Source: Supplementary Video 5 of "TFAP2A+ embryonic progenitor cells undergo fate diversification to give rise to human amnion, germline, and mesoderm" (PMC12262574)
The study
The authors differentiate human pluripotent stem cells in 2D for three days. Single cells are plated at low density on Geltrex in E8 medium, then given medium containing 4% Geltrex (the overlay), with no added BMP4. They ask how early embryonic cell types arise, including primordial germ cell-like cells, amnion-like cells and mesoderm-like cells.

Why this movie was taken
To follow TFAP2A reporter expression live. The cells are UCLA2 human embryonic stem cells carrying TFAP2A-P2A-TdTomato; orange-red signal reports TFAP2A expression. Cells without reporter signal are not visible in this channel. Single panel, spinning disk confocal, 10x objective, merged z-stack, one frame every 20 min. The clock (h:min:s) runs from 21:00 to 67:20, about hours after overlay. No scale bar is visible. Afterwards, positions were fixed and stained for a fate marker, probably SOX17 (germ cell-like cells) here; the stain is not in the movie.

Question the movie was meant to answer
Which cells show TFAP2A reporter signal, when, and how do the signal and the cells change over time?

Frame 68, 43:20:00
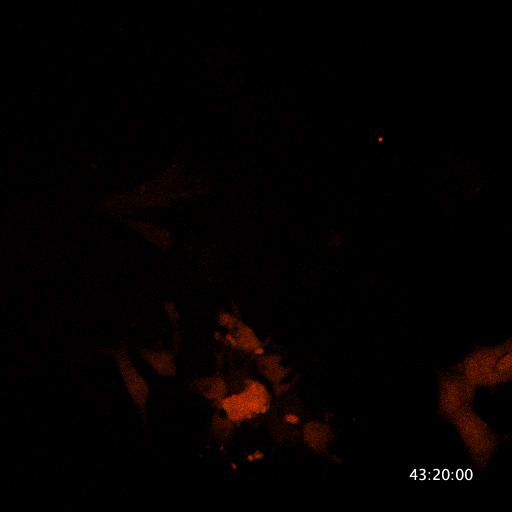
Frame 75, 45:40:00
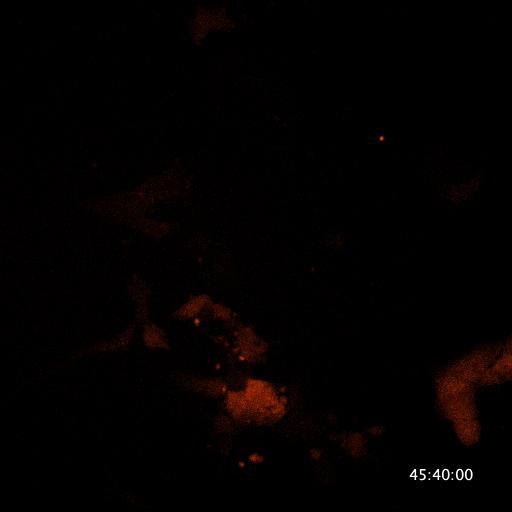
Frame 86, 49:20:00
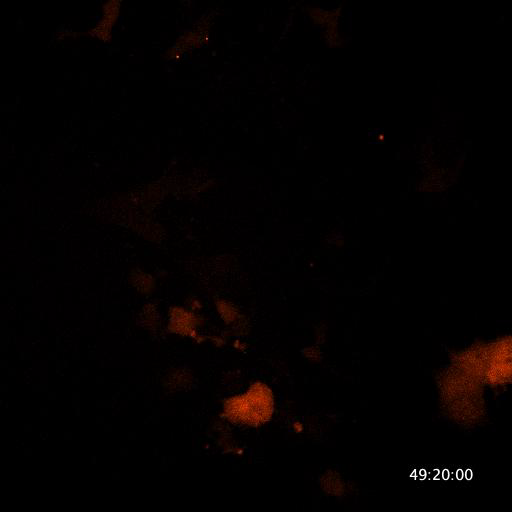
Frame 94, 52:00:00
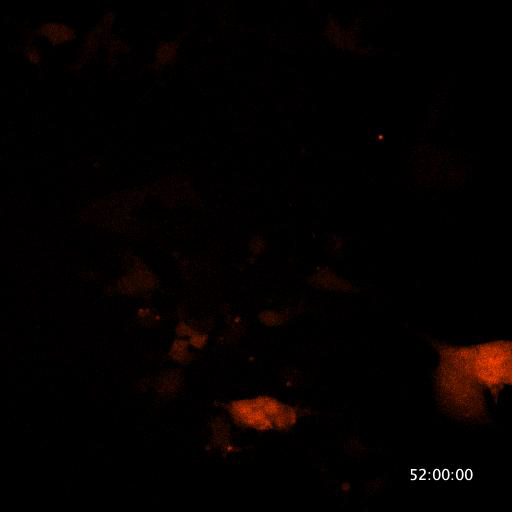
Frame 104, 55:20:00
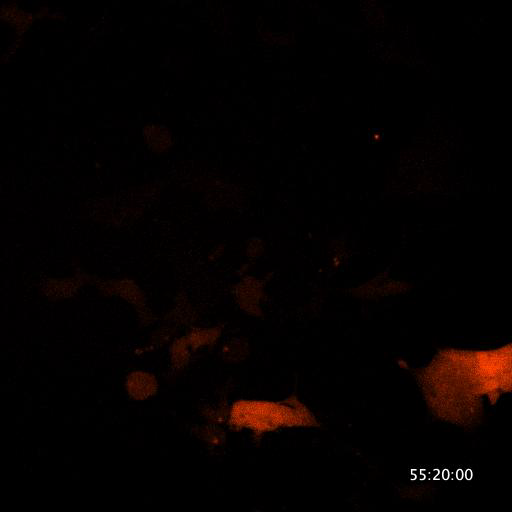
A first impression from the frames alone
Reporter level and cohesion separate together: bright cells stay packed while dim relatives roam. Seen: from about 41 h the first colony breaks into spindle-shaped cells that move, touch, part and dim, while a bright core remains compact through two divisions (54:20 and 65:20). In the band, daughters of the 64:00 division also close up against each other. Established: in other systems TFAP2 factors influence epithelial programmes, and mesoderm-like cells undergo EMT-like scattering. Inference: one small colony may be splitting into an epithelial TFAP2A-high state and a migratory TFAP2A-low state. Spreading makes roaming cells look dimmer, so the link could be partly optical.

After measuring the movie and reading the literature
Bright cells stay put, dim relatives wander off
In this one movie of human stem cells, cells glowing strongly for the gene TFAP2A stay in tight groups while weaker-glowing cells scatter, which fits what the authors already describe as mesoderm-like cells leaving the colony, and nothing here shows that the gene holds cells together.

What could not be tested comes first. This position has no mesoderm or cadherin stain, no volume marker and no TFAP2A loss, and no lineage was followed to the end. In the two independent fields, brightness did not predict staying in place (0 of 2). The conclusions below concern one colony and its neighbours.

At about 21-38 h the central colony is a small, tight group with bright and dim cells side by side. At 39-42 h it sends out arms and spindle cells leave, while a bright core stays. Two core divisions and one band division all keep their daughters in the group.

The main worry was optical: a flattened cell looks dimmer. Rounded cells offer a fairer comparison: 6 of 6 dispersed rounded cells were dimmer than 2 of 2 rounded core cells, by 1.7 to 4.8-fold. Dim signal alone does not explain the apparent movement: the brightest core and band pixels were still occupied after two hours in about 90% of cases, the rest in about 50%, and a computationally dimmed core in 88%.

'They dim as they roam' is not shown. Rounded dispersed cells show no steady fall, total signal in the dispersed area rises (cell number not controlled), and peripheral peaks were already at 0.11-0.64 of the core while attached. Some roamers may come from a second, dim colony that grows into the area.

The two-state reading goes too far. The phase version shows compact colonies with almost no reporter; dim parts of the band are stationary; the source figure shows the dimmer side of the band SOX17-positive and the bright central core mostly SOX17-negative; and in file Supplement 8 the brightest group breaks up.

The paper already states the main point: the earliest GATA6+ mesoderm-like cells come from TFAP2A+ cells and mostly repress TFAP2A once they leave, whereas TFAP2A+ cells sit in CDH1+ colonies. With an MMP inhibitor, GATA6+/CDH1+ cells lack TFAP2A inside colonies, so losing TFAP2A does not require scattering and staying together does not require TFAP2A. That these roamers are mesoderm-like is inferred.

Verdict: a real contrast in this field, already described by its authors. The causal link to cohesion is untested and the same dataset offers counter-examples.

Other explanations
1) Purely optical (spreading thins the signal): about 8%. For: spread cells read lower than rounded ones. Against: 6 of 6 rounded dispersed cells still dimmer, but the smallest gap is only 1.7-fold and only 2 core cells could be compared.
2) Not all roamers are relatives: about 50% that this contributes. A dim second colony grows in from the upper left and meets the central one at about 38-46 h; cells also enter from the top. Direct departure from the star was seen only for a few early left-hand cells. Some cells were dim from about 26 h.
3) Reporter dilution by division after transcription stops: about 35% contributes; not separable here.
4) TFAP2A actively holds cells together: about 5%. Negative colonies are compact; a brightest group breaks up.
5) Bleaching, focus or display: under 5%; the band brightens about three-fold.

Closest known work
PMC12262574 (source, opened) is the nearest: same cells, same claim that TFAP2A falls as cells leave and migrate. What is left as new is only a brightness and mobility measurement for one field, which did not generalise.
PMC10203729 (opened at passages): TFAP2A+ progenitors give PGCs and amnion and are a source of nascent mesoderm; TFAP2A knockout lowers PGCLCs; embryoid bodies; the passages read do not test cohesion.
PMC10326346 (opened at passages): BME overlay with BMP4; TFAP2A+ progenitors give PGCLCs and amniotic ectoderm- and mesoderm-like cells; TFAP2A falls in PGCLCs; no reporter tracking in the passages read.
PMC11272160 (abstract opening only): BMP-driven amnion cascade.
PMC13120680 (abstract opening only): cadherin switching in primitive-streak differentiation of human PSCs.

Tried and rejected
Object tracking, brightness vs speed: Spearman -0.18 (main, p=0.18), -0.03 (movie 7, p=0.66), -0.20 (file Supplement 8, p=0.04). Not usable either way: its dimmed-core control gave spurious speeds of 4-16 px/h because the watershed splits touching cells. Replaced by pixel persistence, which passed its control in the main movie but gave flat (movie 7) and non-monotonic (file Supplement 8) results. My earlier wording 'at least 2-fold' was wrong; the smallest ratio is 1.7. My earlier claim that the core brightens was dropped: it fluctuates and ends at 122. Rejected as stated: a TFAP2A-high epithelial versus TFAP2A-low migratory switch, and TFAP2A causing cohesion. A search for AP-2 control of E-cadherin found nothing on point.

